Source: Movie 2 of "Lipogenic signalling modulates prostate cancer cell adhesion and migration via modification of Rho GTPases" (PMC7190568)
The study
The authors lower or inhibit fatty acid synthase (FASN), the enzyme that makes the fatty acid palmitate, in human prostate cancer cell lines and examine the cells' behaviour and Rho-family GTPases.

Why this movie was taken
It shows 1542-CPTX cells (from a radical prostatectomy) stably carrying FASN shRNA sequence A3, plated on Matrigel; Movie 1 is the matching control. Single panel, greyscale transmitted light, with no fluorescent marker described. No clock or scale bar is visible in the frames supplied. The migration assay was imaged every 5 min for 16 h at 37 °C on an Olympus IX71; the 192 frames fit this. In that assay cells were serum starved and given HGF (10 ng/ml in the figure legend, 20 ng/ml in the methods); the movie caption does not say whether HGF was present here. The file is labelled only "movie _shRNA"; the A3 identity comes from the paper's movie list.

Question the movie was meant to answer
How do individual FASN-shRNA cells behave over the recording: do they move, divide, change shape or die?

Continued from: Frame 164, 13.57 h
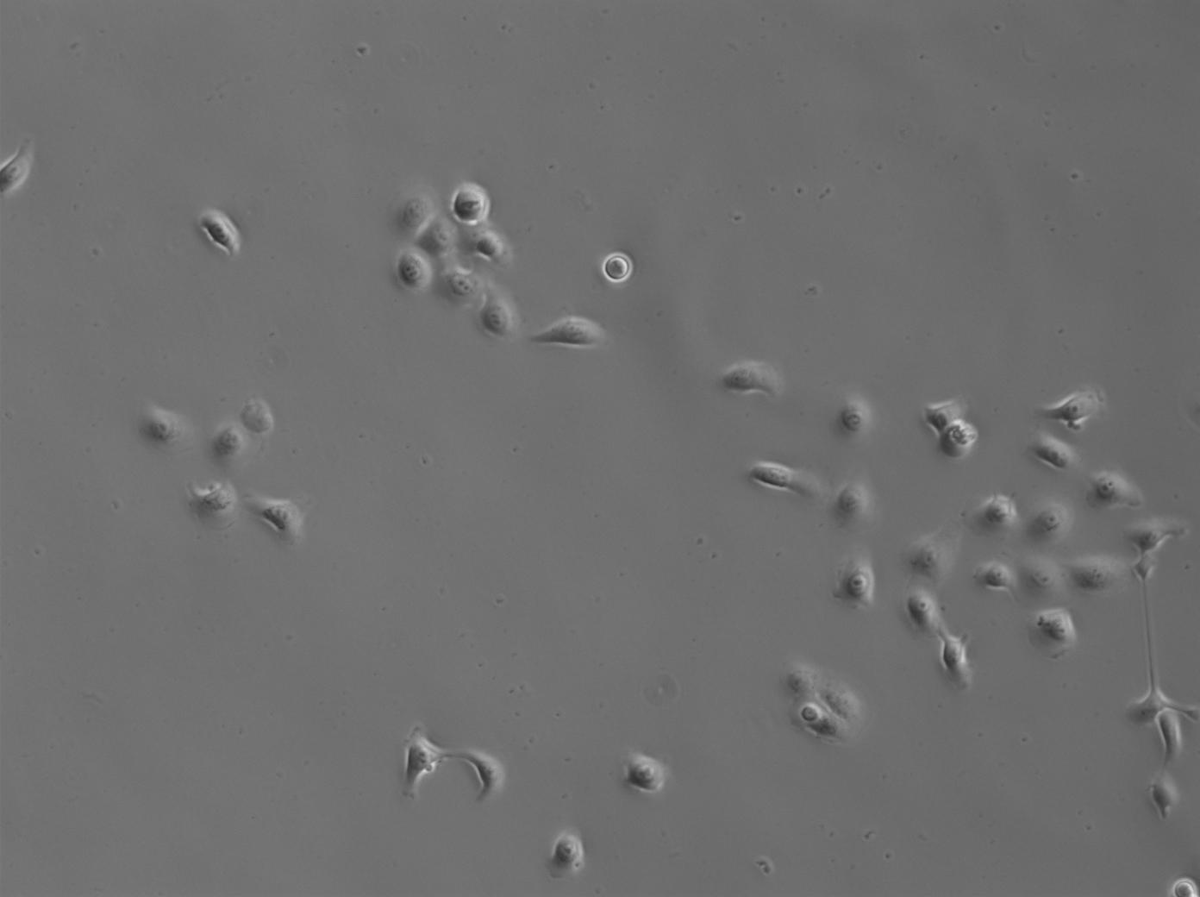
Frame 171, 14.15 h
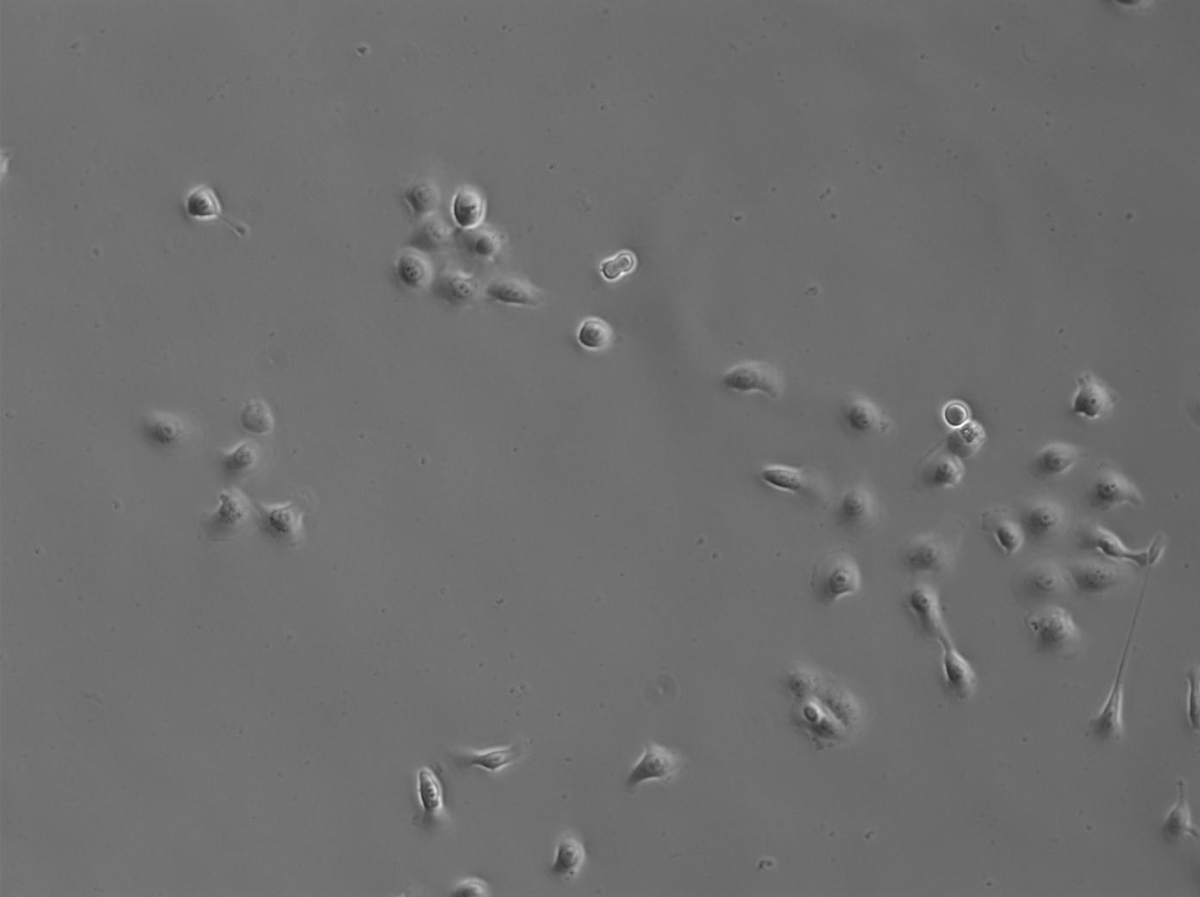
FASN-shRNA cells bring another slow mitosis to cytokinesis: the former spindle beside the upper cluster, round for about 1.6 h, is still spherical at 14.07 h and two-lobed by 14.15 h, confirming mitotic entry. The spindle below it rounds by 14.07 h, and the cell bearing the refractile pair thickens from 13.74 h and is spherical by 14.07 h. Both are probably entering mitosis, though reversible contraction remains possible. The top upper-cluster cell becomes oval but is undivided about 2.7 h after rounding.

The long far-right cell supports the competing-fronts idea: between 13.99 and 14.07 h it loses its side process and neighbour contact, then becomes a single tapered body pulling on its anchored tail. In the adjacent cluster, one cell crawls about a body length to the refractile pair, while another contracts and moves toward the vacated space. The lower-left partners separate by 13.82 h; one stretches, then shortens by 14.15 h. The upper-left traveller compacts, leaving a thin tail as its rear adhesion lags.

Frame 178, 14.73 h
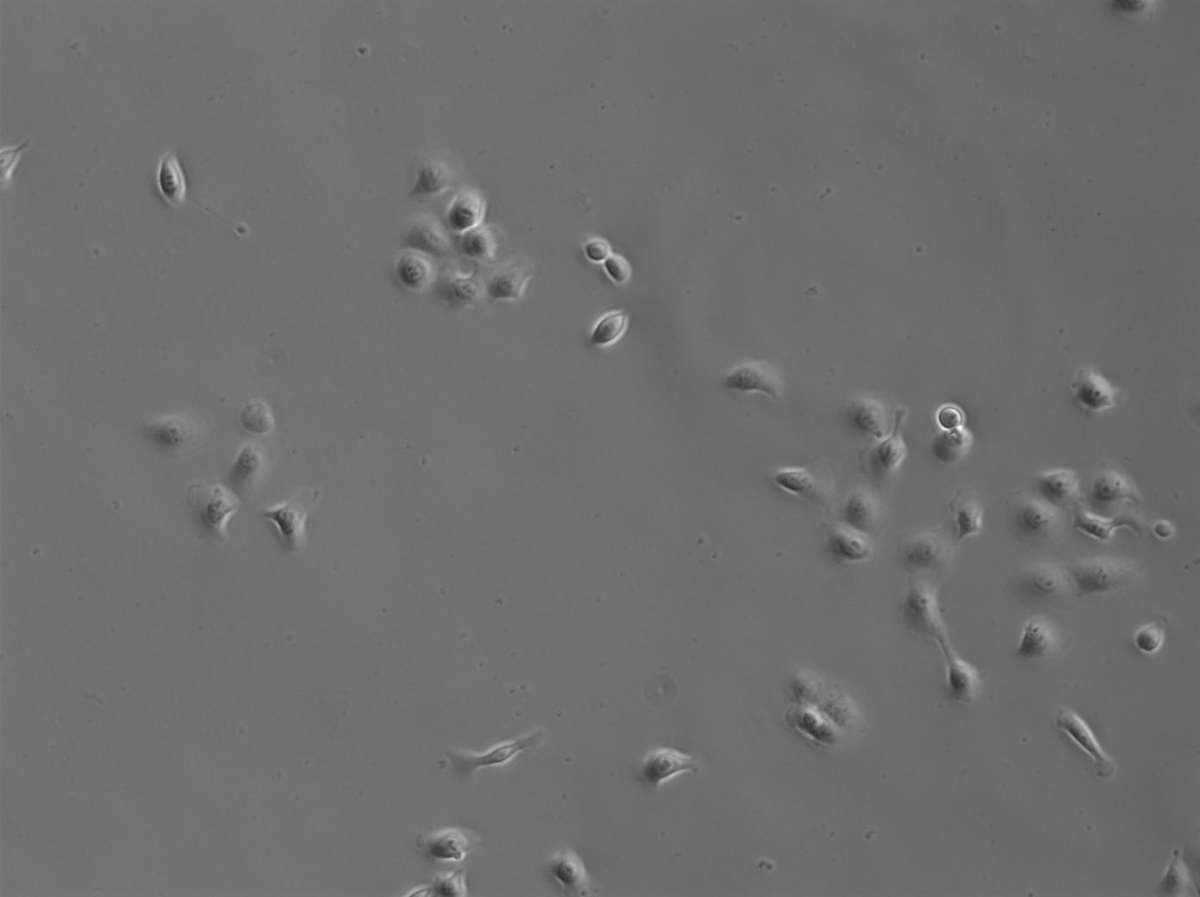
FASN-shRNA cells can crawl hard enough to tear off their own rear. The long far-right cell builds a fork opposite its tail by 14.48 h. Between 14.57 and 14.65 h the tail parts, and the cell becomes a spindle pointing away, leaving its tip as a small body that rounds by 14.73 h. Forward traction and myosin tension apparently exceeded the thin tail's strength before the rear adhesion let go. The upper-left traveller likewise advances while drawing a thread from an anchored bead, so slow rear release recurs.

The former spindle beside the upper cluster finishes dividing by 14.24 h, though its daughters still touch and are only beginning to elongate. The cell below it corrects my mitosis call: it lengthens from 14.48 h and is an undivided, tapered cell by 14.73 h. The cell bearing the refractile body instead stays a smooth sphere, undivided about 40 minutes after rounding, still compatible with mitosis.

The top upper-cluster cell loses its smooth, bright outline, undivided after about 3.2 h, suggesting reversible rounding or mitotic exit without division. Another cell enters from the right edge and compacts.

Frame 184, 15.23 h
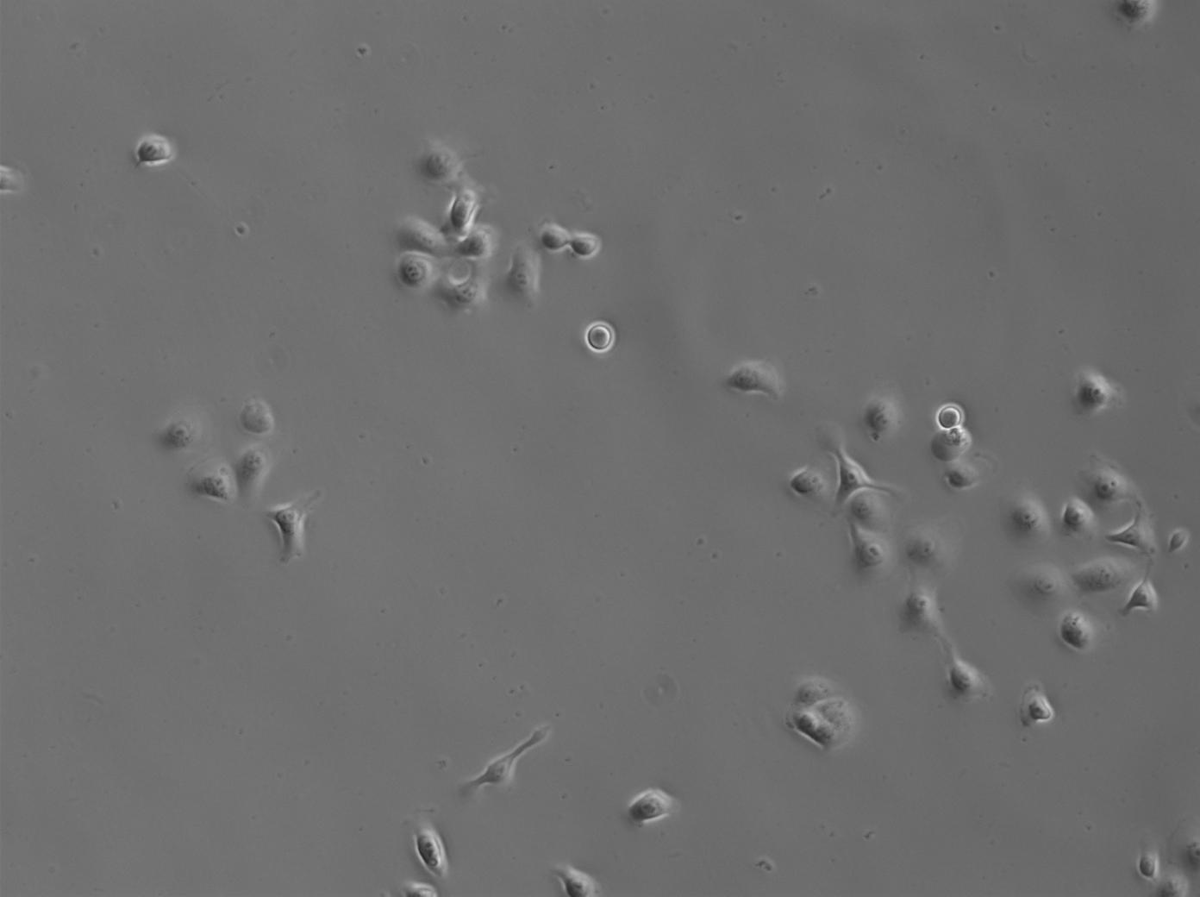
FASN-shRNA cells keep straining against trapped rears, and only some of them let go. The lower-right spindle, the same cell that tore off its tail, stays drawn out to 15.07 h, shifts toward its inner end by 15.15 h while trailing a new tail, and is compact by 15.23 h, fitting quick myosin-driven recoil once adhesion fails. The upper-left traveller instead keeps moving away from its anchored bead, so the thread between them grows longer and thinner but still holds. Near the refractile pair, one cell retracts its lower tail by 14.90 h and moves up beneath the pair, while another withdraws its upward process and becomes multi-pointed, probably with competing fronts. The newcomer from the right edge spreads into a triangle and links by a thin process to a cell in the far-right cluster; the torn fragment becomes teardrop-shaped, perhaps retaining some contractility.

The cell below the upper cluster is fully round by 14.82 h and remains so, reopening the mitosis call I withdrew. The new daughters above it drift toward the cluster, still joined. The top upper-cluster cell is now tapered and undivided, further supporting reversible rounding or exit without division.

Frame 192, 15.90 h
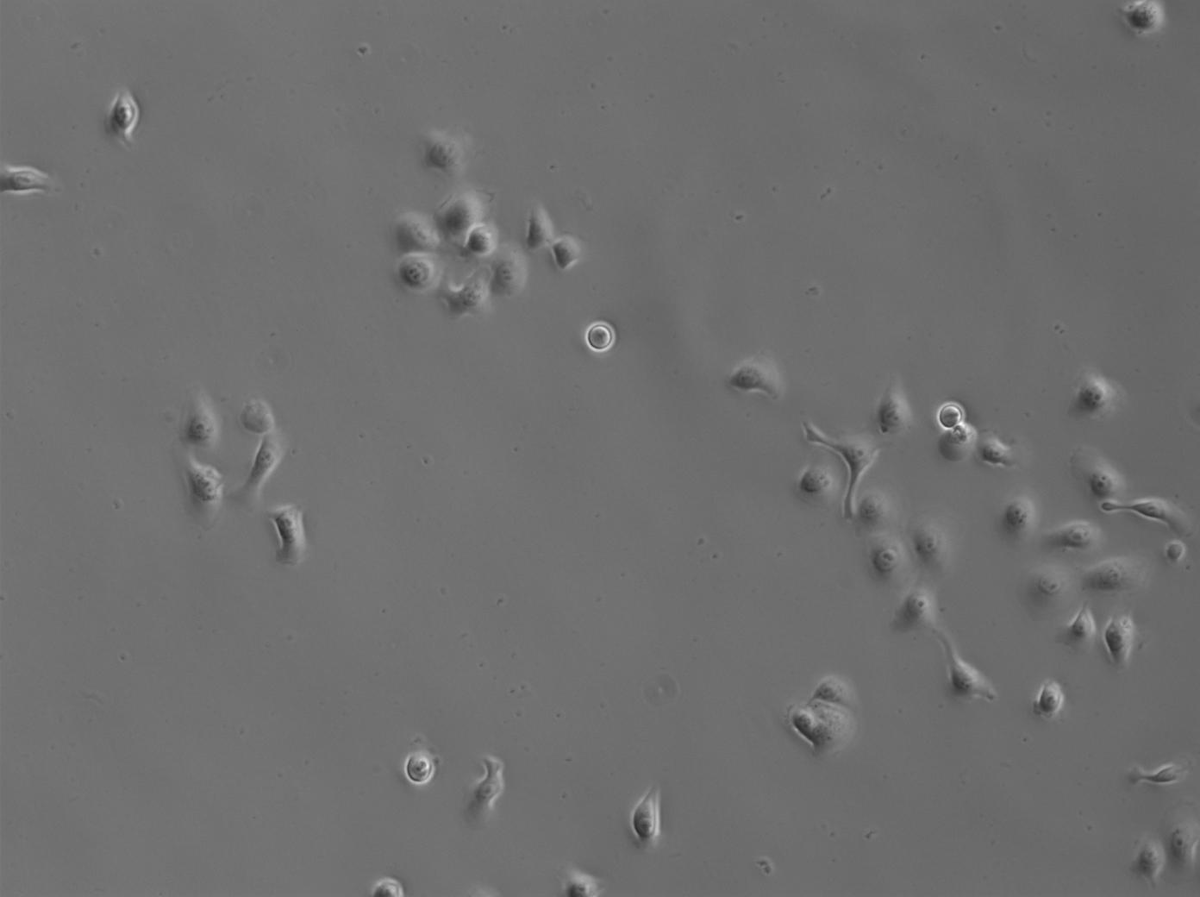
FASN-shRNA cells end the recording still dividing, regripping and crawling. The new daughters beside the upper cluster sharpen by 15.82 h into separate, flattened cells, about 1.6 h after division, far slower than the lower-right pair's 10 minutes, so adhesion recovery varies widely. The tapered upper-cluster cell spreads undivided, further supporting exit from rounding without cytokinesis. The cell below that cluster is still round about 1.1 h on, and the cell bearing the refractile body about 1.8 h on, both compatible with mitosis.

The upper-left traveller's thread to its anchored bead finally parts between 15.58 and 15.66 h, leaving the bead behind. The lower-left bottom cell travels over a body length, then rounds by 15.82 h, perhaps entering mitosis, as the spindle beside it retracts its long process. One lower-right cell crawls out of its group and elongates. At the far right, two cells overlap at 15.57 to 15.65 h and part, apparently exchanging places, so contact need not stop movement. The cell above them contracts, then stretches to the torn fragment; the fragment rounds once they separate, suggesting earlier pulling shaped it and weakening my contractility guess.

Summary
These FASN-shRNA prostate cancer cells crawl on Matrigel by pushing out lamellae, gripping the matrix and contracting the rear; mitosis interrupts this as cells round, divide and regrip. At the start most cells are compact and attached. Throughout, they switch between spindle, fan and multi-pointed forms, but protrusions often withdraw before the body follows. Displacement stays small until about 10.7 h, then roughly doubles as more cells elongate. Some travel clearly: the upper-left cell moves about two body lengths between 10 and 10.7 h, and a far-right cell tears off its own tail at 14.57 to 14.65 h.

Divisions recur from 1.25 to 1.50 h until 14.24 h. Some take about 40 minutes to an hour from rounding, others 2 to 4.7 h and one more than 7 h, with a cluster of late divisions between 7.3 and 9.2 h. Re-adhesion takes from about 10 minutes to 1.6 h. The field also becomes fuller, through division and cells entering from outside.

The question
The movie answers it well for individual cells: they move, divide and change shape. Divisions are clear at 1.25 to 1.50, 6.74 to 7.41, 8.24 to 9.16, 9.57, 9.99 to 10.07, 12.99 to 13.15 and 14.15 to 14.24 h. Death is limited: the lobulated refractile body carried in by a crawling cell at about 8.3 h is probably a dying cell, but there is no viability marker, and the ragged split at 7.25 to 7.41 h and the blebbing lower-left cell look like late divisions.

Beside the matching control movie, these cells travel much less: their typical net displacement per hour is about a fifth of the control's until 10.7 h and about two-fifths afterwards, and the control cells are elongated from early on. That fits FASN loss slowing migration, but it rests on one field each, and knockdown and HGF are not visible.

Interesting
Mitosis may be delayed and sometimes abandoned. Several cells divide after hours of rounding, and the top upper-cluster cell rounds by 11.49 h, then respreads undivided after about 3.2 h. This could be checkpoint delay and slippage, exit from mitosis without proper chromosome segregation (PMC7098889). Control cells also stay round for about 2 h or more before dividing, so some of the delay may belong to the cell line or the imaging; only the longest waits seem unusual. I am confident of the timing, less of the cause. Test with labelled histone and tubulin, a checkpoint inhibitor, palmitate rescue and counts in many fields.

Rear release may be limiting. Anchored tails stretch, trail beads and once tear (13.15 to 15.66 h). Macrophages lacking RhoA and RhoB retract their tails poorly (PMC4848558), so weak Rho activity is possible. But control cells also draw out very long tails and leave beads behind, so this is not a signature of FASN loss. Test with labelled paxillin, a RhoA biosensor and myosin inhibition.

One cell might be engulfing another. Round bodies of the ragged pair nestle among flattened cells at 11.24 h, one remains at 13.57 h, and it loses its round outline gradually after about 14.2 h. Simple respreading of a late daughter fits best; entosis or clearance of a dying cell is less likely. Test with membrane labels, confocal imaging and a lysosomal marker.

